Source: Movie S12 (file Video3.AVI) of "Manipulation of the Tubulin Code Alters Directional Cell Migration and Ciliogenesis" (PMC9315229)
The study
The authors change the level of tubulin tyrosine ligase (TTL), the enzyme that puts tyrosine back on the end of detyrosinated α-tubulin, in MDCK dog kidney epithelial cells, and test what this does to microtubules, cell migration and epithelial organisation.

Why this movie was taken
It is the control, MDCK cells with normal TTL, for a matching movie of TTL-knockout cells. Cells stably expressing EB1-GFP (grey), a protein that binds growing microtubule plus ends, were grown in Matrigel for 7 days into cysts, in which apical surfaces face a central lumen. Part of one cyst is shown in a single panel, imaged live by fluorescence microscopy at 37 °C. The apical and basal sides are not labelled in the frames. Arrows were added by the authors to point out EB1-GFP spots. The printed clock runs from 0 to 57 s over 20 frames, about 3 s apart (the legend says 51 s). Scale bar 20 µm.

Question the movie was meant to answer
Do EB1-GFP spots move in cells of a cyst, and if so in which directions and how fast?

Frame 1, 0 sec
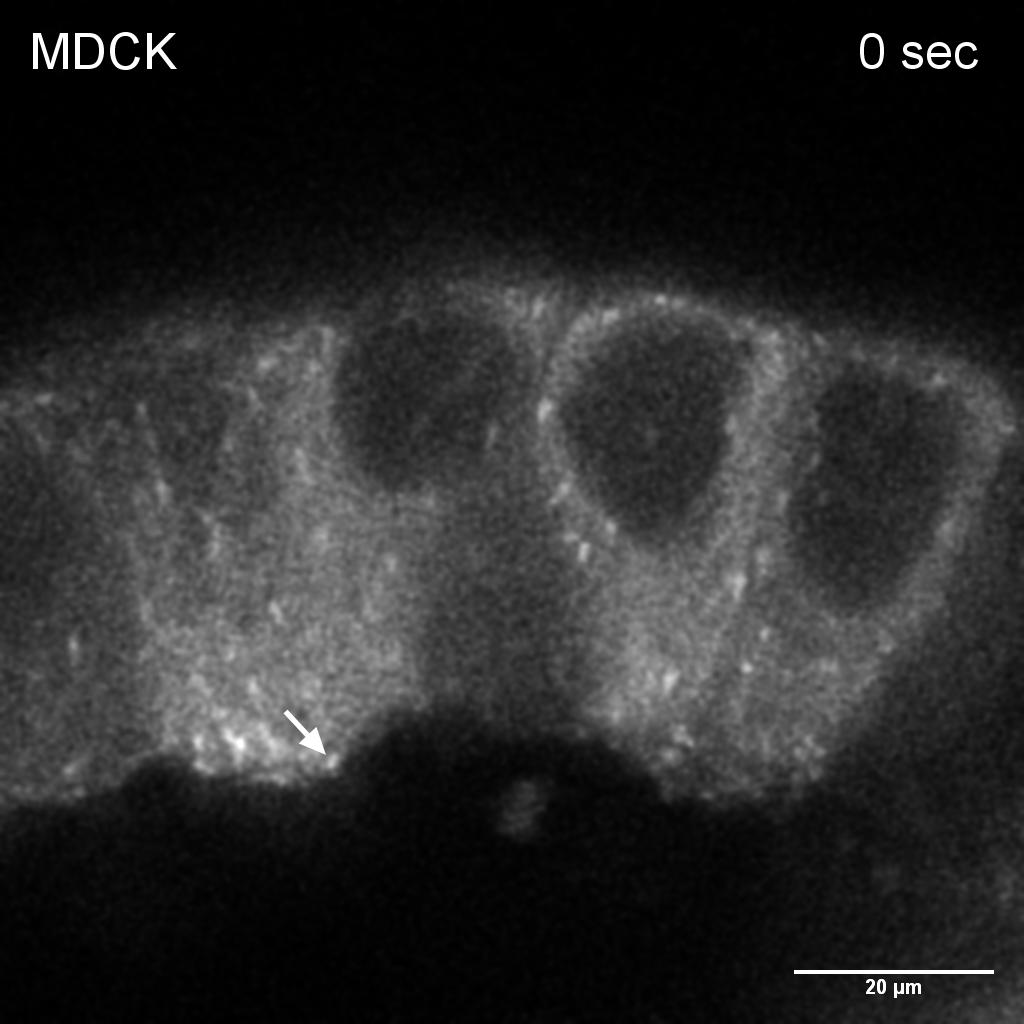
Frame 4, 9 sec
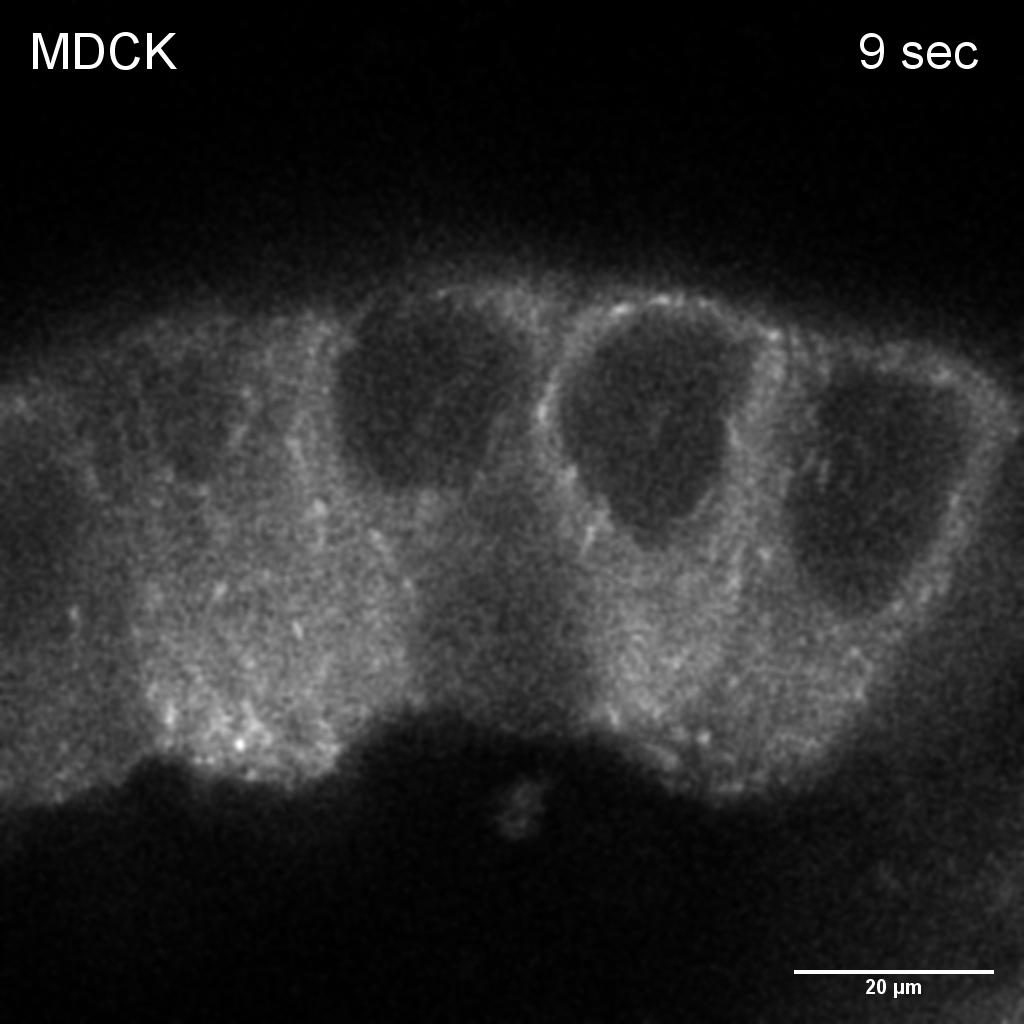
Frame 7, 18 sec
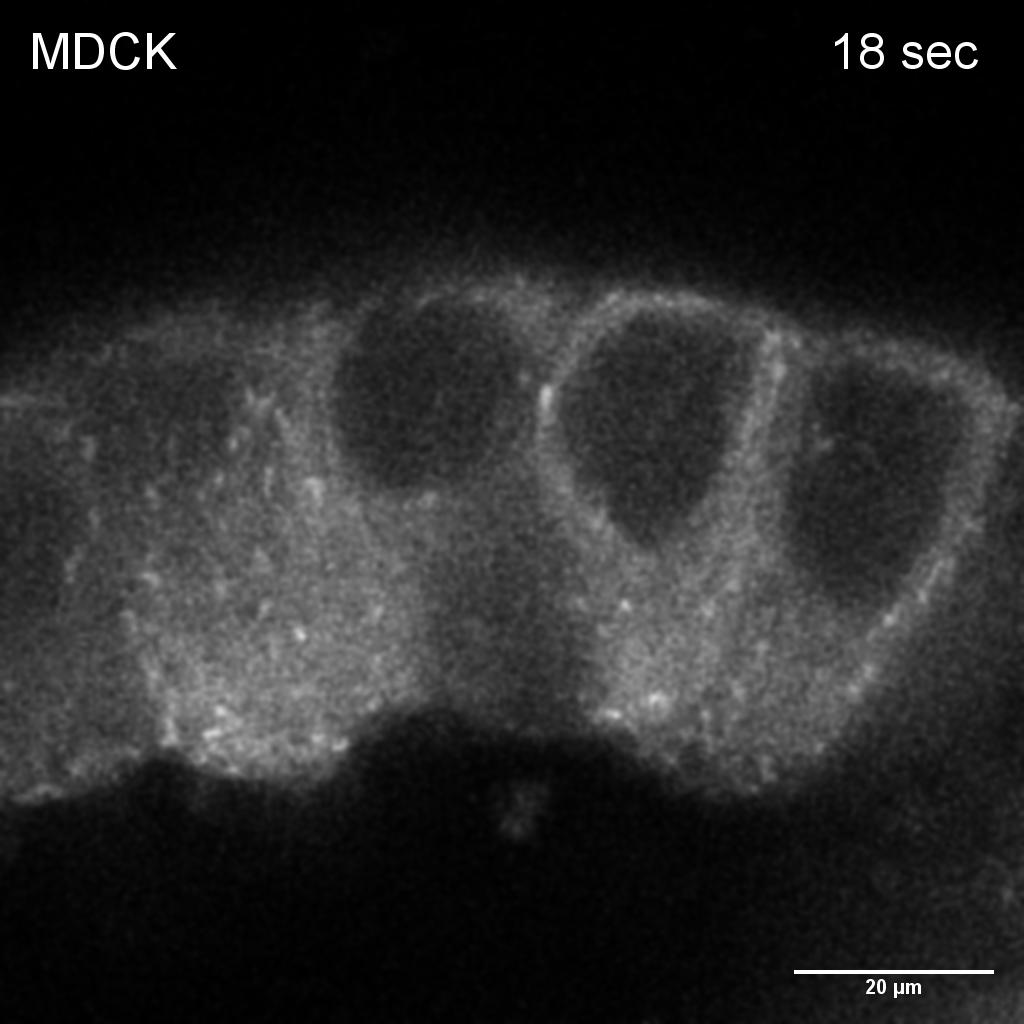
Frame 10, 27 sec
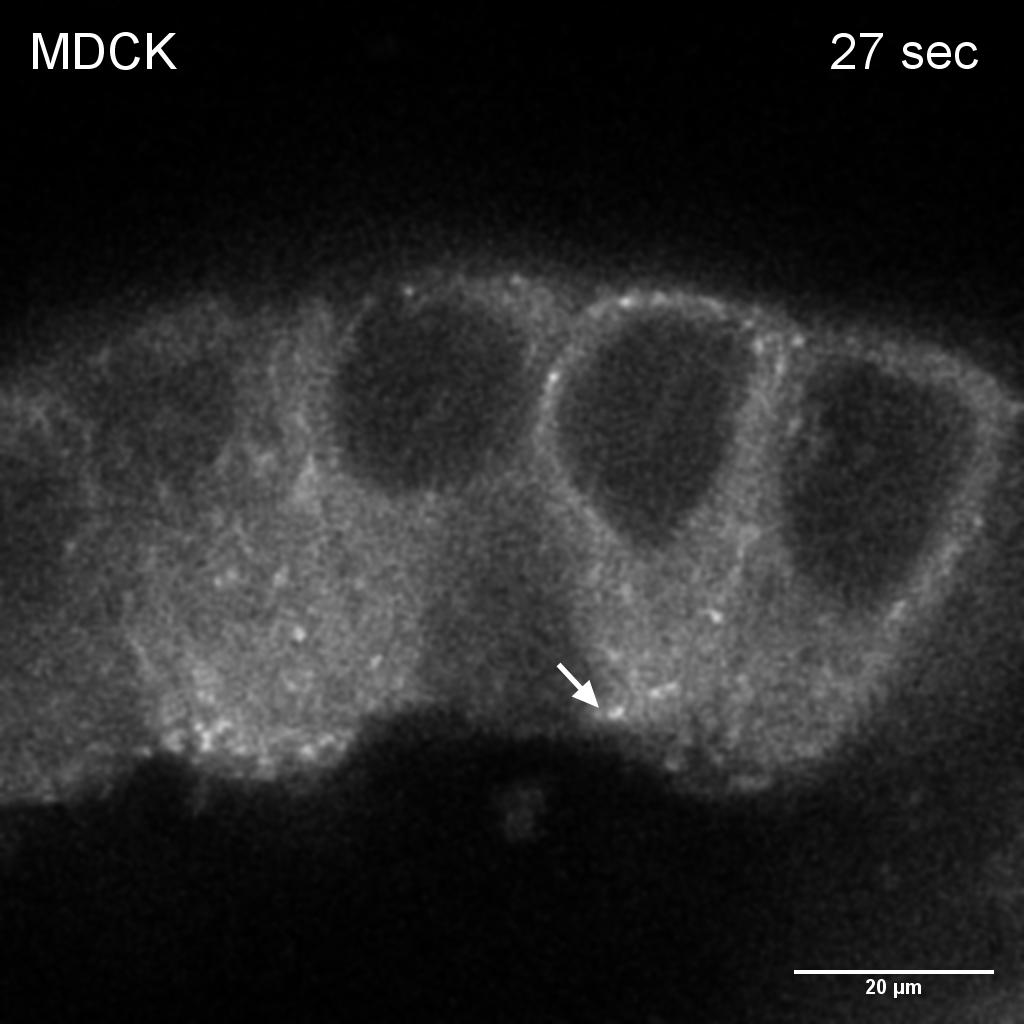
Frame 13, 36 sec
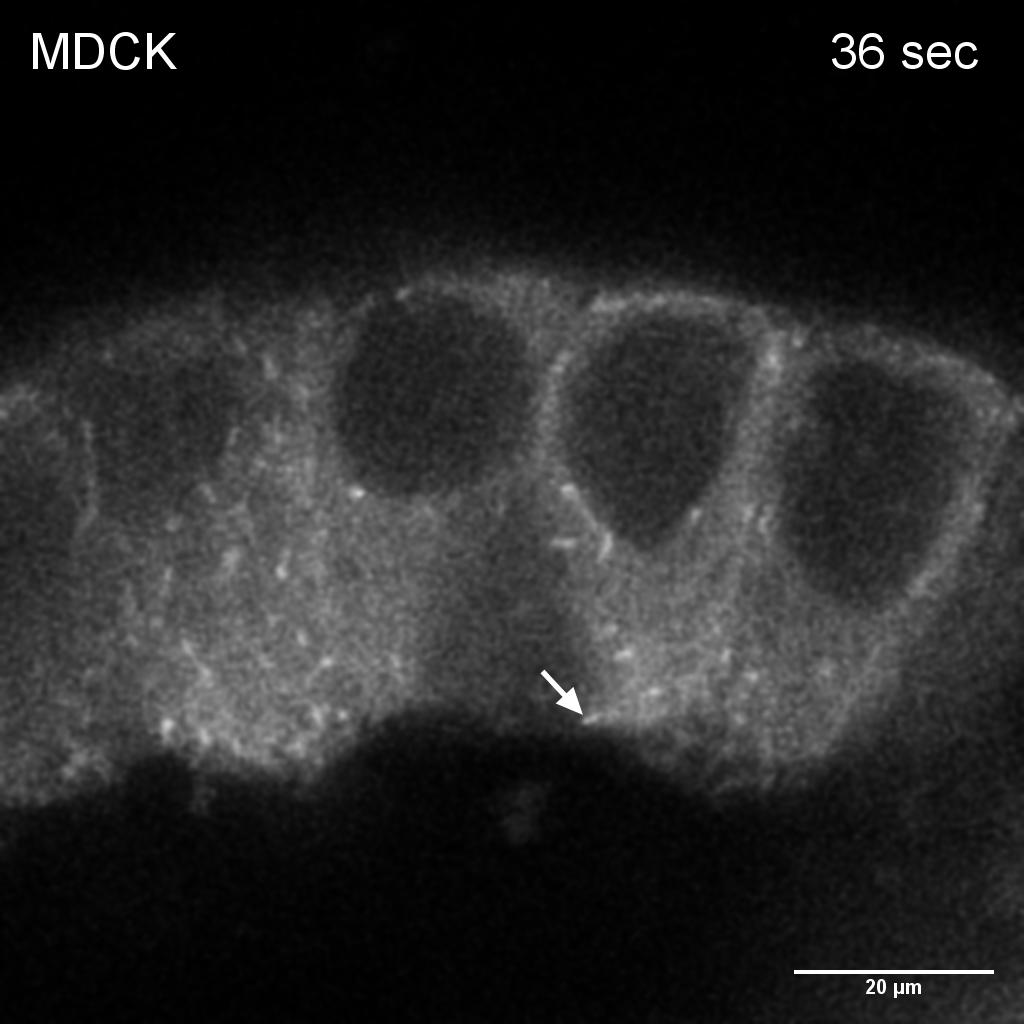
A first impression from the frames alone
EB1 is brightest at the apical cortex although tracked comets run mostly toward the base. Seen: comets followed through the cytoplasm run mainly basally, while the densest and brightest spots are nearly still at the luminal cortex, including those arrowed. The legend describes arrowed comets as oriented to the apical membrane, but no clear travel toward it is resolved. Known: plus ends point mostly basally in columnar epithelia, so basal travel is expected. The apical enrichment is the unexplained part. Inference: this may be a second population, such as tips growing in the plane of the apical web and seen in section, ends stalled at the membrane, or tips at nucleation sites before they run basally. The comet leaving this region at 33 s supports the last for at least one tip.

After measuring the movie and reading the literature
Bright, slow EB1 spots under the apical membrane
In one kidney-cell cyst, growing microtubule tips in the cell body mostly move away from the lumen, while a minority of brighter EB1 spots just under the lumen-facing surface show almost no net travel, much as the paper and earlier work would lead one to expect.

The cause of the apical brightness cannot be settled here: there is no en face view, no 3D tracking and no marker for the cilium, centrosome or minus ends. What can be tested is the pattern, in one cyst.

In the cell body, EB1 tips travel basally: 38 of 46 directed tracks deeper than 8 um, with 6 apical, or 20 of 27 with stricter regions and surface-normal axes. Reversing the frames flips the bias and shuffling removes it. A tracking-free correlation is basal in 4 of 4 regions.

Close to the lumen, bright puncta are several times more frequent in 3 of 3 well-labelled regions, and not in the one dim cell. Mean intensity is not raised, so thickness is a poor explanation. But total spot density is flat with depth, the median tracked spot is no brighter, and the far-right region gains little in contrast. The first reader's 'densest and brightest' therefore means a bright minority.

These spots show little net travel: pooled basal velocity is 0.018 against 0.070 um/s deep (p=0.008), and speed is lower (p=0.022). By region each difference is significant in only 1 of 3, and the far-right region shows no slowing. The apical surface itself retreats at about 0.04 um/s, enough to explain the residual drift.

Do they grow along the surface? My first test said so strongly, but with surface-normal axes and only well-labelled regions it is 9 of 16 against 7 of 27 (p=0.059), with about half of the nine expected by chance. A stricter threshold gives p=0.014, carried by the left region. In-plane growth is a possibility, not a finding.

The paper already reports the basal majority, an apical minority and prominent apical EB1, which it places at the ciliary base. A focus that persists for 57 s fits that. Five to nine foci per frame in the left region fit it less well, although several cells may overlap there. Apical networks of mixed polarity and cortical tips in polarised MDCK cells are also known. A mixture of the two is my best guess. Nucleation before basal runs is untested, and the 33 s comet was not verified. The second arrowed spot moves about 0.5 um lumenward and about as far sideways.

The knockout cyst agrees faintly but its apical tracks do not beat shuffling. What remains is a depth-resolved description of one cyst: modest, and consistent with known biology.

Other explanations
1. Ciliary base or centrosome as main source (about 20%): this is the paper's own reading. For: persistent foci, Figure 6D. Against: many foci per apical profile. Not excluded where the section may hold several cells.
2. Tips at nucleation sites about to run basally (about 12%): for, the basal array starts on this side; against, no emission sequence was resolved and the 33 s comet was not verified. Essentially untested.
3. Edge, thickness or free EB1-GFP (about 8%): against, mean intensity is no higher apically and the dim cell lacks the bright peaks. But one dim cell is a weak control because its spots rarely pass the threshold at any depth.
4. A large hidden apically directed stream (about 5%): against, 0 of 27 deep and 1 of 16 apical directed tracks go lumenward in the well-labelled regions at the lower threshold. In a check, 6 of 46 deep tracks did. A brief lumenward correlation peak in the far-right cell at 6 s was not seen with surface-normal axes. Movement along z cannot be tested.
Surface retreat explains the slow basal drift of apical spots, not their brightness.

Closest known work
Nearest: PMC9315229 (the source, opened): same basal majority and apical EB1 accumulation, which it assigns to the ciliary base. Left as new: only the split of brightness and velocity by depth in one cyst.
PMC4357431 (opened, passages): epithelial microtubules form apico-basal bundles with plus ends basal, and networks of mixed polarity under the apical and basal membranes; EB3 comets become cortical in polarised MDCKII. Differs: cell layers, no direction by depth.
PMC5356440 (opened, passages): 3D MDCKII cysts with CLIP-170 and ninein at apical junctional sites; cites live GFP-EB1 work and plus-end targeting to junctions. Differs: no EB1 tracking in the cyst.
PMC4151085 (opened, passages): EB1 comets in the apical plane of fly wing epithelium. Differs: other tissue, en face.
PMC2922650: could not be opened, not used.

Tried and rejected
Stage drift, bleaching, arrows (masked), edge effect (dim cell), chance linking, surface retreat. My own first claim of strong sideways motion (p=8e-6) was weakened by surface-normal axes and by region. Clear lumenward travel of the second arrowed spot: only about 0.5 um. Nine searches found no open paper measuring EB1 direction by depth in MDCK cysts; this does not show that none exists.

